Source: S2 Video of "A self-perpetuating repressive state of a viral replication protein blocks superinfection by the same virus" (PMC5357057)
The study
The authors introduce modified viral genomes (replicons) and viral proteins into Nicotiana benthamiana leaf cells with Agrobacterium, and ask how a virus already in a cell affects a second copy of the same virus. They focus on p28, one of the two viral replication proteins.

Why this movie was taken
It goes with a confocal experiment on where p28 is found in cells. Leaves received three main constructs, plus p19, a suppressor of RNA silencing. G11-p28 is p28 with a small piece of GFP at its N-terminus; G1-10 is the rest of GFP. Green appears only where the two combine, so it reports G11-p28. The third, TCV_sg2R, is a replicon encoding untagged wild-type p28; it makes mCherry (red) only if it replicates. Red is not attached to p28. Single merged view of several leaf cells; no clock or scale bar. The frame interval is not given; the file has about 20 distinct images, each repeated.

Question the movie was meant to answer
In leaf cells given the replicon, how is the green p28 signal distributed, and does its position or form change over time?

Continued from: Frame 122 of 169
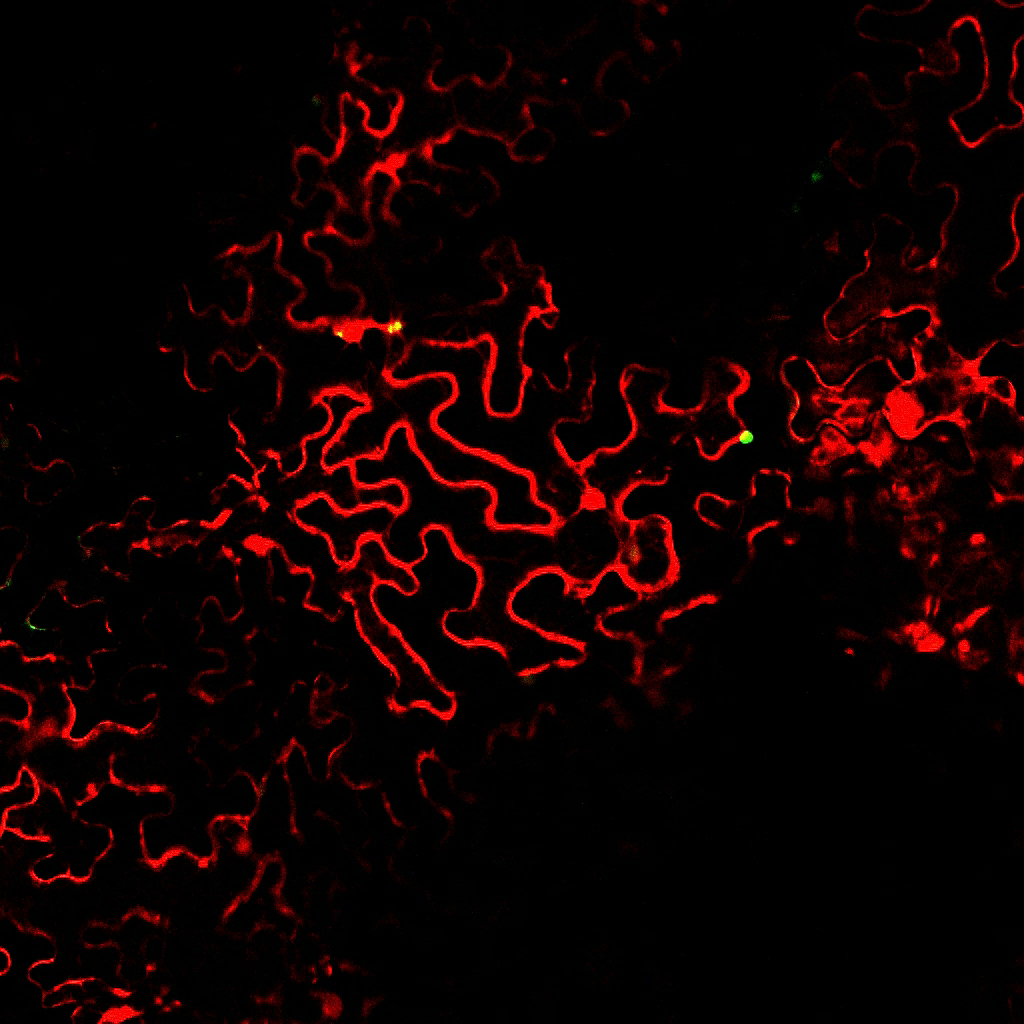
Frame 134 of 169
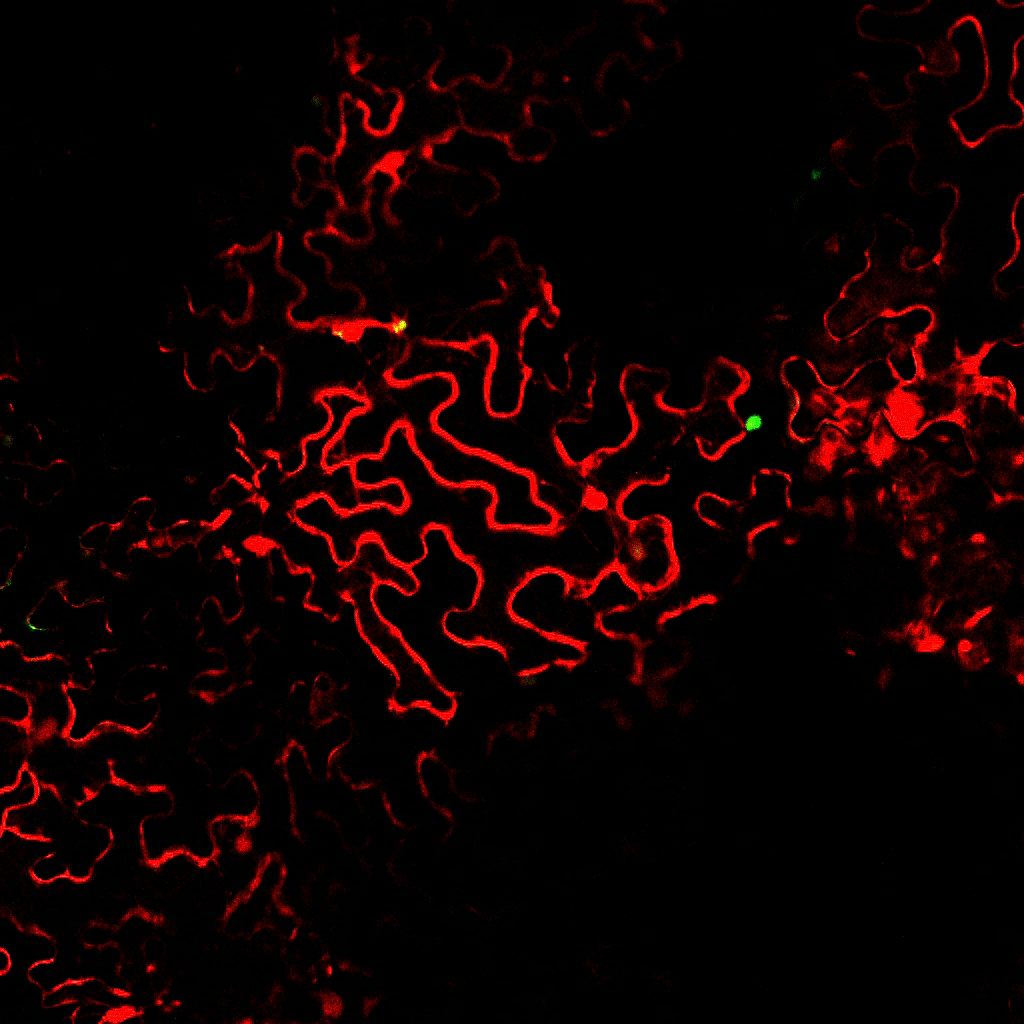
The most mobile p28 body moves a little more than its own width further along the lobe edge and now sits just outside the mCherry-filled rim, with almost no overlap. This strengthens the reading that it lies in the thin cortical cytoplasm of the neighbour across the wall, where mCherry is not visible. If so, p28 can be condensed where replication is undetected, either because the replicon never reached that cell or because p28 suppresses it; the movie can't distinguish these. The body is also larger and no longer round, being about a third longer than it is wide. Two touching bodies, a body deformed against the wall, or a better focal position could give this; new p28 is not needed to explain it.

Beside the presumed nucleus of the strongly replicating cell, the two-lobed p28 cluster moves outward by about half its width at the end of its cytoplasmic bridge, while the p28 spot on the nucleus's other side stays put, so the two are drawing apart. The marginal streak holds still. Nearby cytoplasm keeps streaming, gathering into lumps below the neighbouring group's presumed nucleus, yet no p28 visibly disperses.

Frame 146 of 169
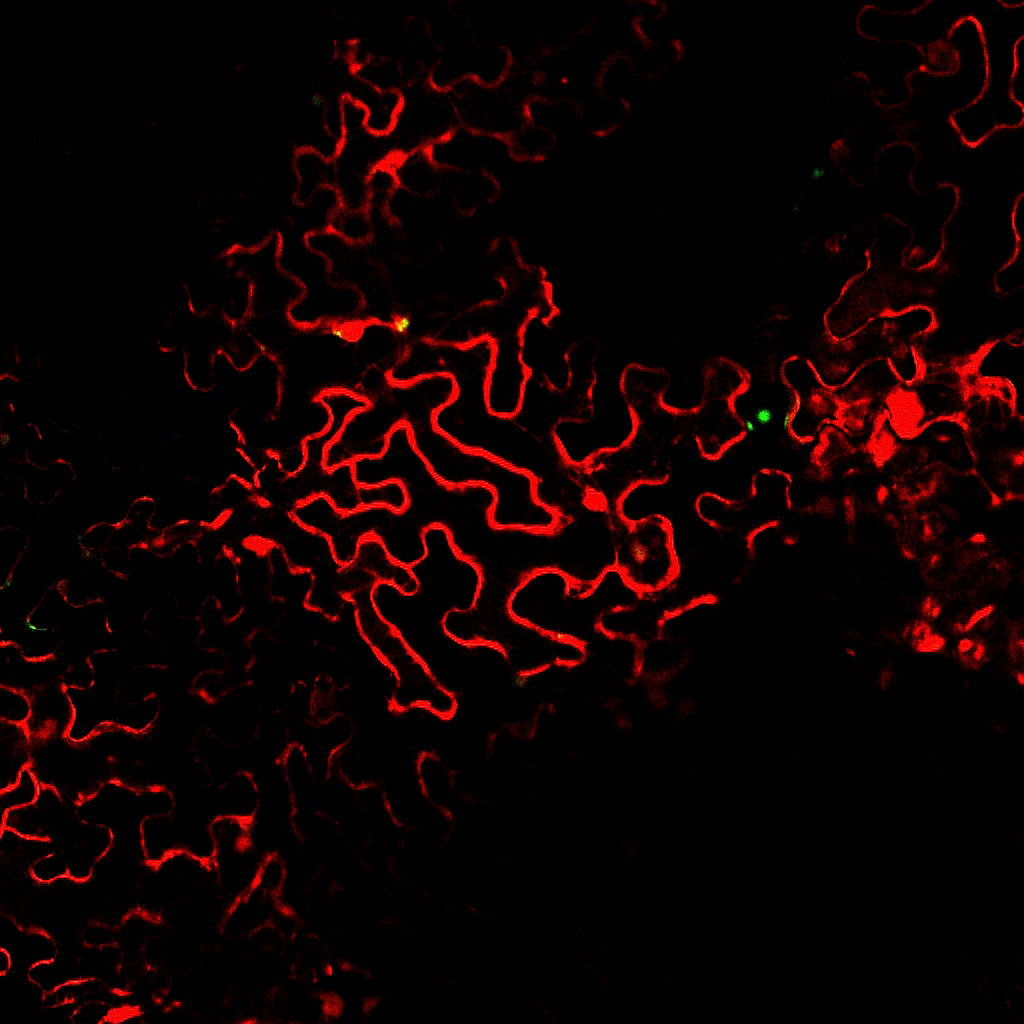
The most mobile p28 body leaves the replicating cell's lobe and moves about its own width into the mCherry-free gap toward the neighbouring group. This strengthens the view that it belongs to a cell in between, where replicon expression is undetected. It was probably carried in a cytoplasmic strand or the thin cytoplasm above or below the vacuole.

A smaller p28 spot remains at the lobe edge where the elongated body had been, and the travelling body is smaller and round again. The elongated form was therefore probably two touching bodies that have now separated, or one that split; the recorded steps are too far apart to tell. A thin p28 streak is also newly visible along the opposite margin, just beyond a stretch of the neighbouring group's rim that has carried faint p28 since the start. p28 thus appears to line both sides of that intermediate cell, although the streak may simply have entered focus.

The main p28 cluster and the older marginal streak barely move, although cytoplasm in the neighbouring group again redistributes around its presumed nucleus. No diffuse p28 spreads from the bodies, so even if one split, p28 remained condensed.

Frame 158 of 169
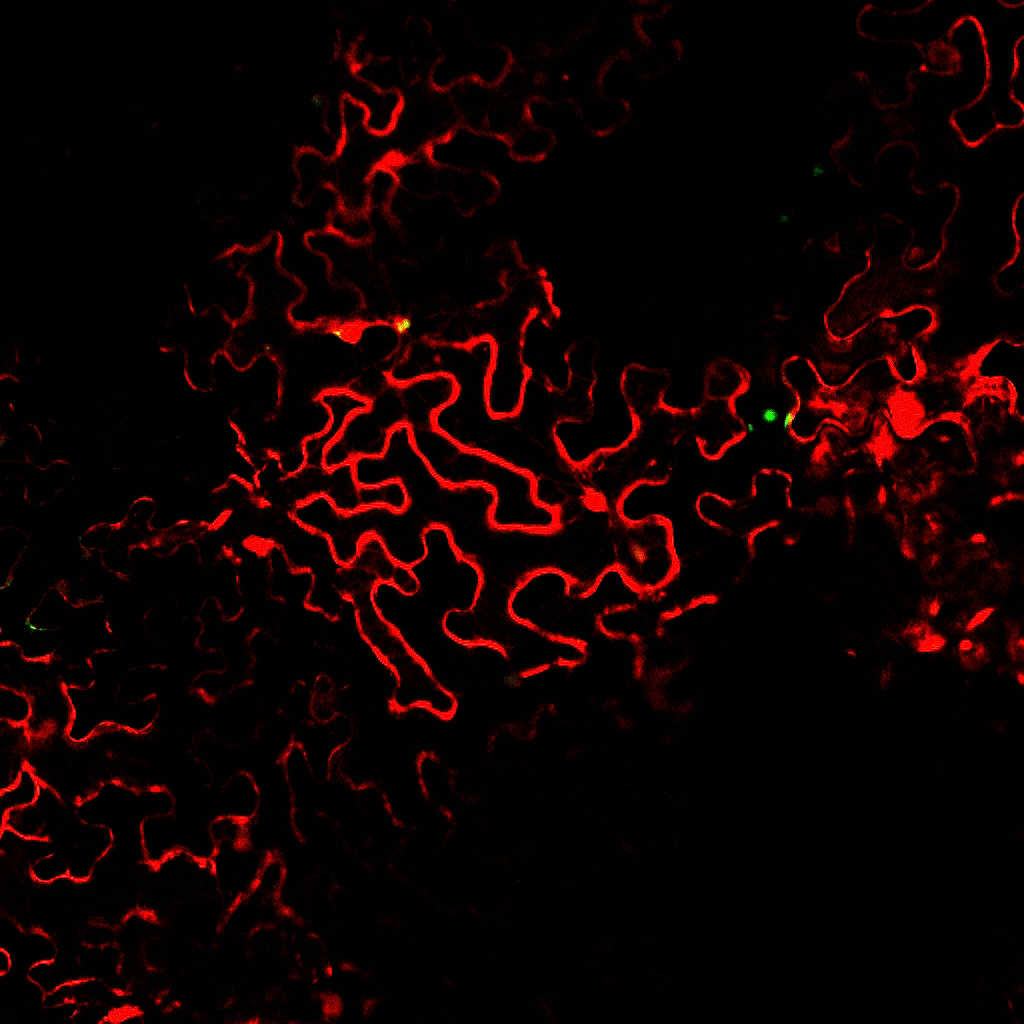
P28 is being redistributed as separate condensed bodies across the gap between the replicating cells. The round body moves about half its width further from the lobe, slower than its recent steps, and keeps its size. The small spot left at the lobe edge dims, while p28 on the opposite margin changes from a thin streak to a brighter, thicker body. Material carried along the cortical cytoplasm, or a body turning or moving into focus, would explain this more simply than new p28 synthesis.

The enlarged streak now partly overlaps the neighbouring group's mCherry rim, so my reading that p28 lines both sides of one intermediate cell is less secure: this body could lie in the replicating neighbour, or just across the wall from it.

Far from there, in another area with little mCherry, a small p28 spot is visible well away from the dim patch it once adjoined. It is probably the same companion, carried off along the cell, although it was too faint in recent images to follow with certainty. The main p28 cluster keeps its two-lobed form and place, the single spot across the presumed nucleus remains, and the older marginal streak holds still. Cytoplasm around the neighbouring group's presumed nucleus keeps redistributing, yet no p28 visibly spreads into it.

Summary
Turnip crinkle virus replication is already established in many leaf epidermal cells at frame 1. mCherry, made only after the replicon copies itself, fills their peripheral cytoplasm and strands. Untagged replicon p28 is invisible; the visible p28 is G11-p28, completed by G1-10.

Visible p28 is almost entirely confined to a few compact bodies throughout. In one strongly replicating cell, a two-lobed cluster moves away from the presumed nucleus, from about two to about five of its own widths between frames 1 and 158. On the nucleus's other side, two small spots approach each other and give way to one brighter spot by 98. A streak at another cell's margin stays put but dims by about half, perhaps through focus or bleaching. A round body where mCherry is sparse drifts one way through frame 86, turns toward a replicating cell's lobe at 98 and reaches it at 110, follows the lobe edge through 134, then enters the mCherry-free gap by 146–158, leaving a small spot behind.

Cytoplasmic strands keep rearranging, probably by actomyosin streaming, which could carry the bodies: inert protein inclusions in leaf cells of this species are carried passively this way (PMC4591342). No body visibly disperses.

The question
G11-p28 is punctate and stays condensed while some bodies move. Frames 1, 61, 86, 134 and 158 show this, with the clearest movement at 86–158. Form changes modestly: the round body elongates at 134 and is round again at 146 with a smaller spot left behind, other spots meet, part, brighten or fade, and focus could explain some of that. Only faint p28 lines a few cell margins. A companion movie of replicon-infected cells (S3) does show one replicating cell with p28 along its whole margin, several times stronger relative to mCherry than in other cells, so a strong diffuse pool here would have been seen.

The movie answers the question partly. The bodies beside the presumed nucleus are the best case inside a replicating cell; the most mobile body probably lies in a cell without detectable mCherry. Few bodies are visible, only 15 distinct images exist and their interval is unknown. Without a replicon-free comparison, the movie itself cannot show that replication or wild-type p28 caused the condensation. A later review by the same group reports that G11-p28 alone is diffuse and that untagged p28 converts it into large foci in about half of cells (PMC5788904), which would explain the pattern.

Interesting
1. Most mCherry-rich cells show no visible p28 body, and the brightest late body lies in an mCherry-free gap. Condensed p28 might suppress replication there, or constructs may have reached cells unevenly. In other TCV work, foci of p28-GFP go with strong repression, and a repressed replicon still makes p28 (PMC5788904), so absence of mCherry does not prove absence of replicon. The pattern is fairly clear, its cause uncertain. Scoring both signals in many cells, with a constitutive marker on the G11-p28 plasmid and mutant p28 controls, would test it.

2. p28 bodies differ in mobility: the round body travels, the perinuclear cluster creeps outward and the marginal streak stays. Tethering to membranes or cytoskeleton may differ. The difference is clear, the mechanism a guess. Timed z-stacks with ER, mitochondrial and actin markers, plus latrunculin, would test it.

3. p28 bodies may both split and join. A dim patch has a companion spot from frame 38 that lies far from it by 158; the elongated round body at 134 becomes two by 146; two perinuclear spots become one by 98. This could mean loosely joined aggregates or membrane clusters. Confidence is moderate for the parting and meeting, low for true fission or fusion, because bodies may overlap or enter focus. Fast volumetric tracking would settle this; photobleaching would test whether bodies exchange p28.

